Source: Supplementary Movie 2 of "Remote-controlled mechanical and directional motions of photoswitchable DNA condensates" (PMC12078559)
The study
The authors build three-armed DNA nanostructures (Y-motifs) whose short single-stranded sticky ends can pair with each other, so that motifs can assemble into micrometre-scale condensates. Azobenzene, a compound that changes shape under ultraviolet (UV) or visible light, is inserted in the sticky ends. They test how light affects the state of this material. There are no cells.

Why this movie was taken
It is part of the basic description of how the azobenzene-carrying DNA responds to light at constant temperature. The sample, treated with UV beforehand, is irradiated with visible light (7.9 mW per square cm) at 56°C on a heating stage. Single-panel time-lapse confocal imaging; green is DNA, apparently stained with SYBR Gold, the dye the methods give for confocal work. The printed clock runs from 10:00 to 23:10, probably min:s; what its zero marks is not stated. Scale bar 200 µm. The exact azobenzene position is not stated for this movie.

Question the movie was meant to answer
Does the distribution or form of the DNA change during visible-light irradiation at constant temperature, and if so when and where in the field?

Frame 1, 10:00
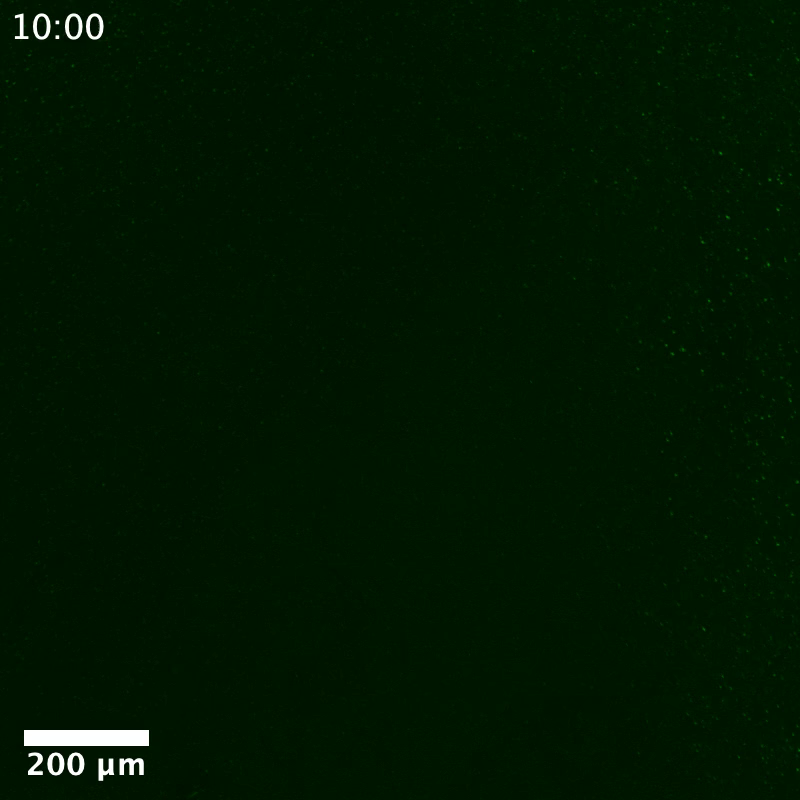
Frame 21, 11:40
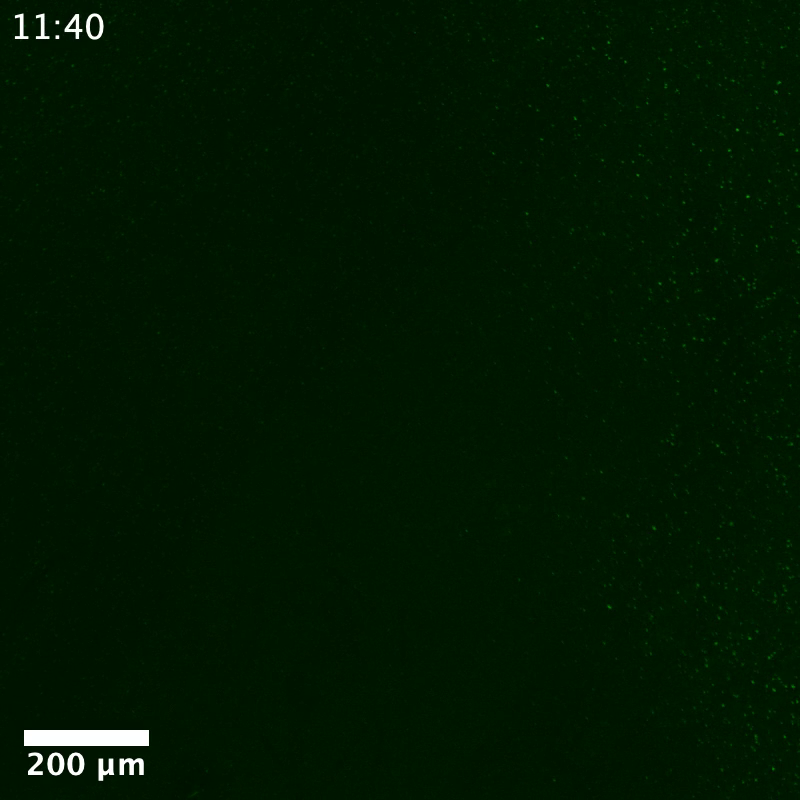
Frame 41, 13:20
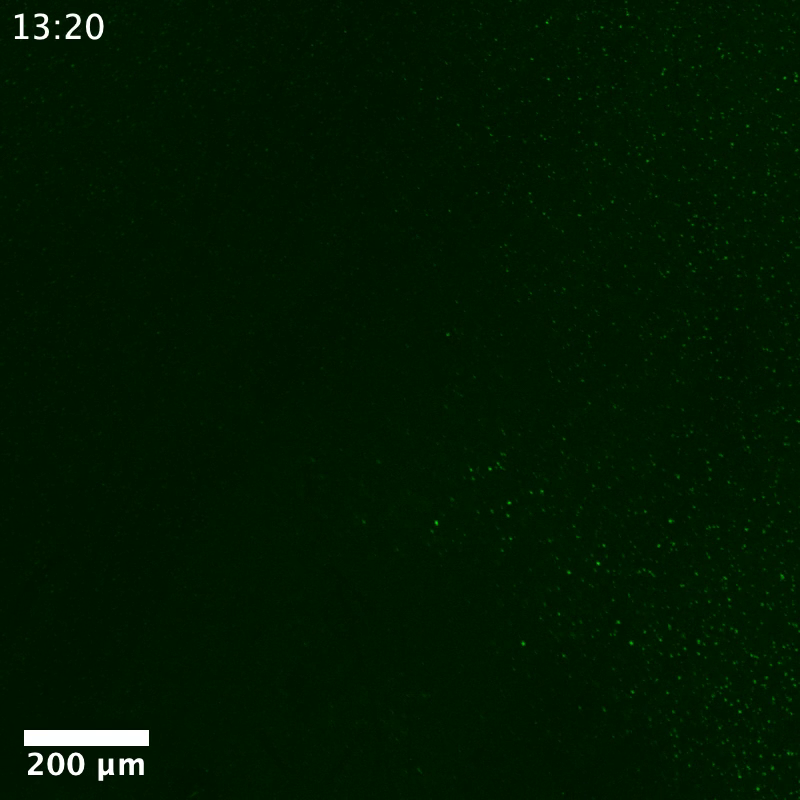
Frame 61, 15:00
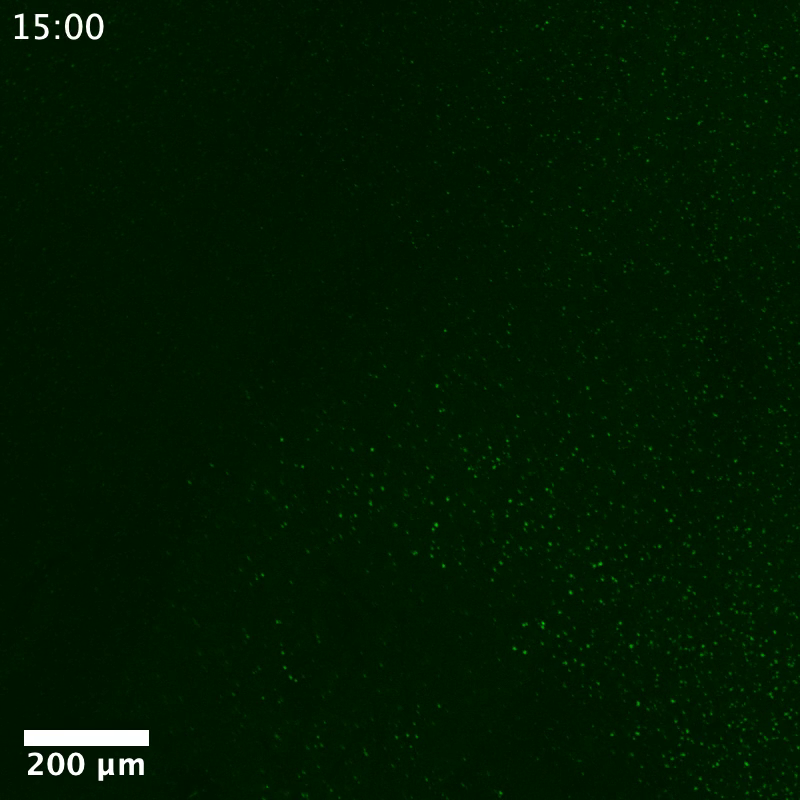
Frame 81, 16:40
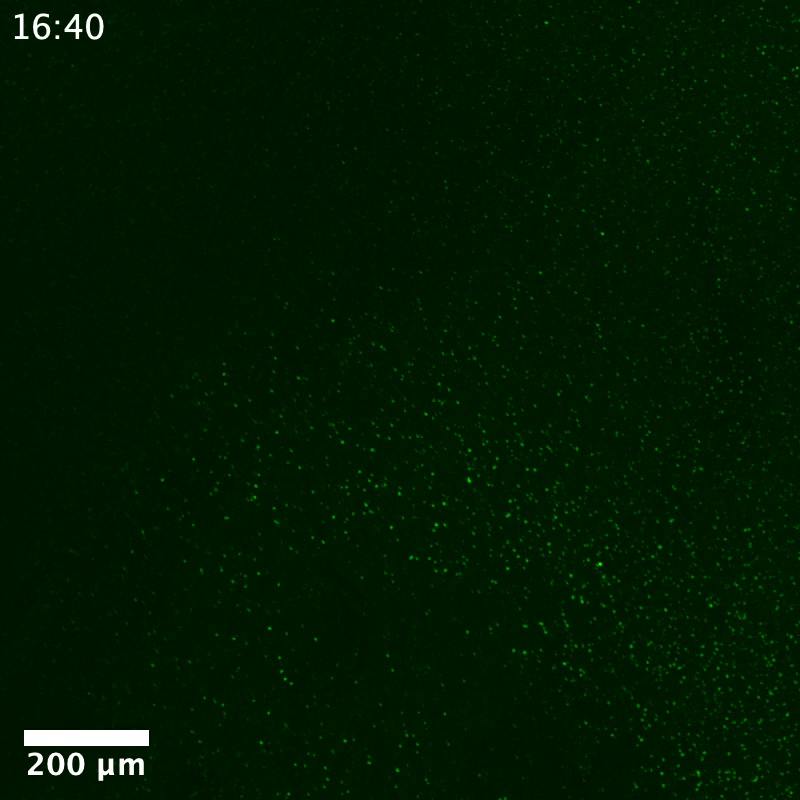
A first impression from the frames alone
Condensation spreads across the field as a patchy front, against the local drift on the right and faster than the drift on the left. Seen: puncta are mainly on the right at 10:00, reach right of centre by 12:30-13:20, the lower left-of-centre by 15:00, the left edge thinly by 18:20 and the upper left later. The notes measure an advance of about 2-3 µm/s against drift of about 0.3-0.45 µm/s, so sideways carriage cannot produce it. Inference: uniform illumination at uniform temperature would give near-simultaneous nucleation, so either a small temperature or light-dose gradient sets when motifs cross the threshold, or condensates made out of plane reach focus at different times. A front driven by local depletion or release of motifs is a remoter guess.

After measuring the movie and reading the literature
DNA droplets reach the imaged plane unevenly
Under visible light, DNA droplets appear across one imaged plane from right to left over several minutes; nearly all of those first seen at the advancing edge are already drifting outward, and many then slow and stop, which suggests but does not prove that they settle from above through a slow circulating flow.

Three things needed to prove the explanation below are missing. There is no z-stack; my test for droplets coming into focus failed its control; and brighter droplets did not stop sooner, contrary to simple settling. The cause is therefore inferred.

What is seen is firm, in this one field. DNA dispersed by UV returns as puncta under visible light, first on the right at 10:00, then across the centre, at the left edge by about 17:20 and in the upper left after 21:00. The order holds at three of three thresholds, and the edge advances left in five of five rows at 1.5-2.7 µm/s. Newly visible puncta drift outward from a point near the field centre: 81% of 3978 moving tracks lie close to that direction, against 24% after shuffling. The front thus opposes the drift on the right and outruns it on the left, as the first reader said.

Tracking adds how puncta appear. Of 180 new ones at the leading edge, 165 were already moving and one was at rest. Many then slow and stop. Only 1016 of 3248 moving puncta were followed to rest, most others being lost by the tracker and 469 vanishing; of 848 followed for at least 200 s, 731 ended at rest. Moving puncta often have resting neighbours in the same frame (71% of 15,667 spot-frames), and slowing is closer to a straight line than an exponential in 796 of 1083 tracks.

I infer, at about 0.6, that droplets formed above the plane settle on to the glass through a sheared, diverging flow, and that the front is largely their order of arrival. The 1 mm deep, oil-covered chamber on a Peltier stage makes convection plausible. Nucleation on the glass is disfavoured; nucleation in fluid just above it is not.

Settling alone does not explain the order: the right fills before the left in 12 of 12 comparisons at equal distance from the flow centre. A lateral difference in temperature, light or upper-level transport is needed. The movie cannot tell which. The reader posed gradient or out-of-plane arrival as alternatives; the evidence favours both together. Its exclusion of sideways carriage holds only in the imaged plane.

No other movie opened repeats the experiment. The paper uses this movie only to show recondensation, and the figures that treat that process give size, not spatial order. Convection-patterned deposits are known in evaporating films. The objective and scale bar seem inconsistent, so absolute speeds may be fivefold too high. The finding is real, ordinary in kind, and a caution against reading single-plane counts as local condensation rates.

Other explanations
1. Nucleation in or just above the plane, timed by a lateral temperature or light gradient: 0.25 as the whole story, about 0.5 as the cause of the right-to-left order. For: one-sided order not centred on the flow; 56°C is near the cis dissolving temperature of one design, SE1x7, about 56°C (Fig. 3b), although the design in this movie is not stated. Against as nucleation on the glass itself: 1 of 180 leading-edge puncta starts at rest. No temperature or dose map exists. 
2. Upper-level circulation carrying condensed DNA leftward and dropping it: about 0.3 as the cause of the order. For: a near-bottom outflow needs a return flow. Against: it is unseen. The reader's 'sideways carriage cannot produce it' is shown only for the plane imaged (median travel 20 µm before rest in long tracks). 
3. Stage motion, bodily drift or magnification: excluded by resting neighbours. 
4. Threshold or brightness artefact: order kept at 3 of 3 thresholds; background rises by only 2-4 counts; <0.05. 
5. Self-propagating front from depletion or release: no evidence for it, 0.03.

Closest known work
PMC11831166 (opened in passages) is the nearest: in evaporating ouzo films, nucleated droplets move with Bénard-Marangoni convection, and slowly sedimenting particles deposit in a pattern when convection is present but evenly when it is not. Same: phase-separated or sedimenting particles whose deposit is shaped by convection. Different: evaporating film, polygonal cells, no light switch, no DNA, no sweeping front. What is left as new here is only this instance: a one-sided arrival front against and across a diverging flow in photoswitched DNA. PMC12078559 (opened): the source, recondensation only. PMC12373509 (opened in passages): linear front of an invader strand inside a DNA condensate; different mechanism. PMC10907372 and PMC6906453 (search abstracts only): timed DNA condensation, and vesicles in convection. A cited work on emulsion patterns behind a phase-separation front (Moerman 2018, reference list; PMC5889637) could not be opened, so I cannot say how close it is.

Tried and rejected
Blur-to-sharp as proof of descent: rejected by its control. Brighter-settles-faster: came out weakly opposite. My earlier count of 954 of 982 reaching rest was selected for tracks of at least 200 s and used a brief dip in speed; the unselected figure is 1016 of 3248. Stacked 'static births' are mostly re-acquired old puncta, since they are already visible 60 s earlier. Whole-block correlation: dominated by resting spots. Background rise ahead of puncta: small, field-wide, ambiguous. Movie 1 as flow control: no free puncta. 'Births' are first detections, not nucleation times.

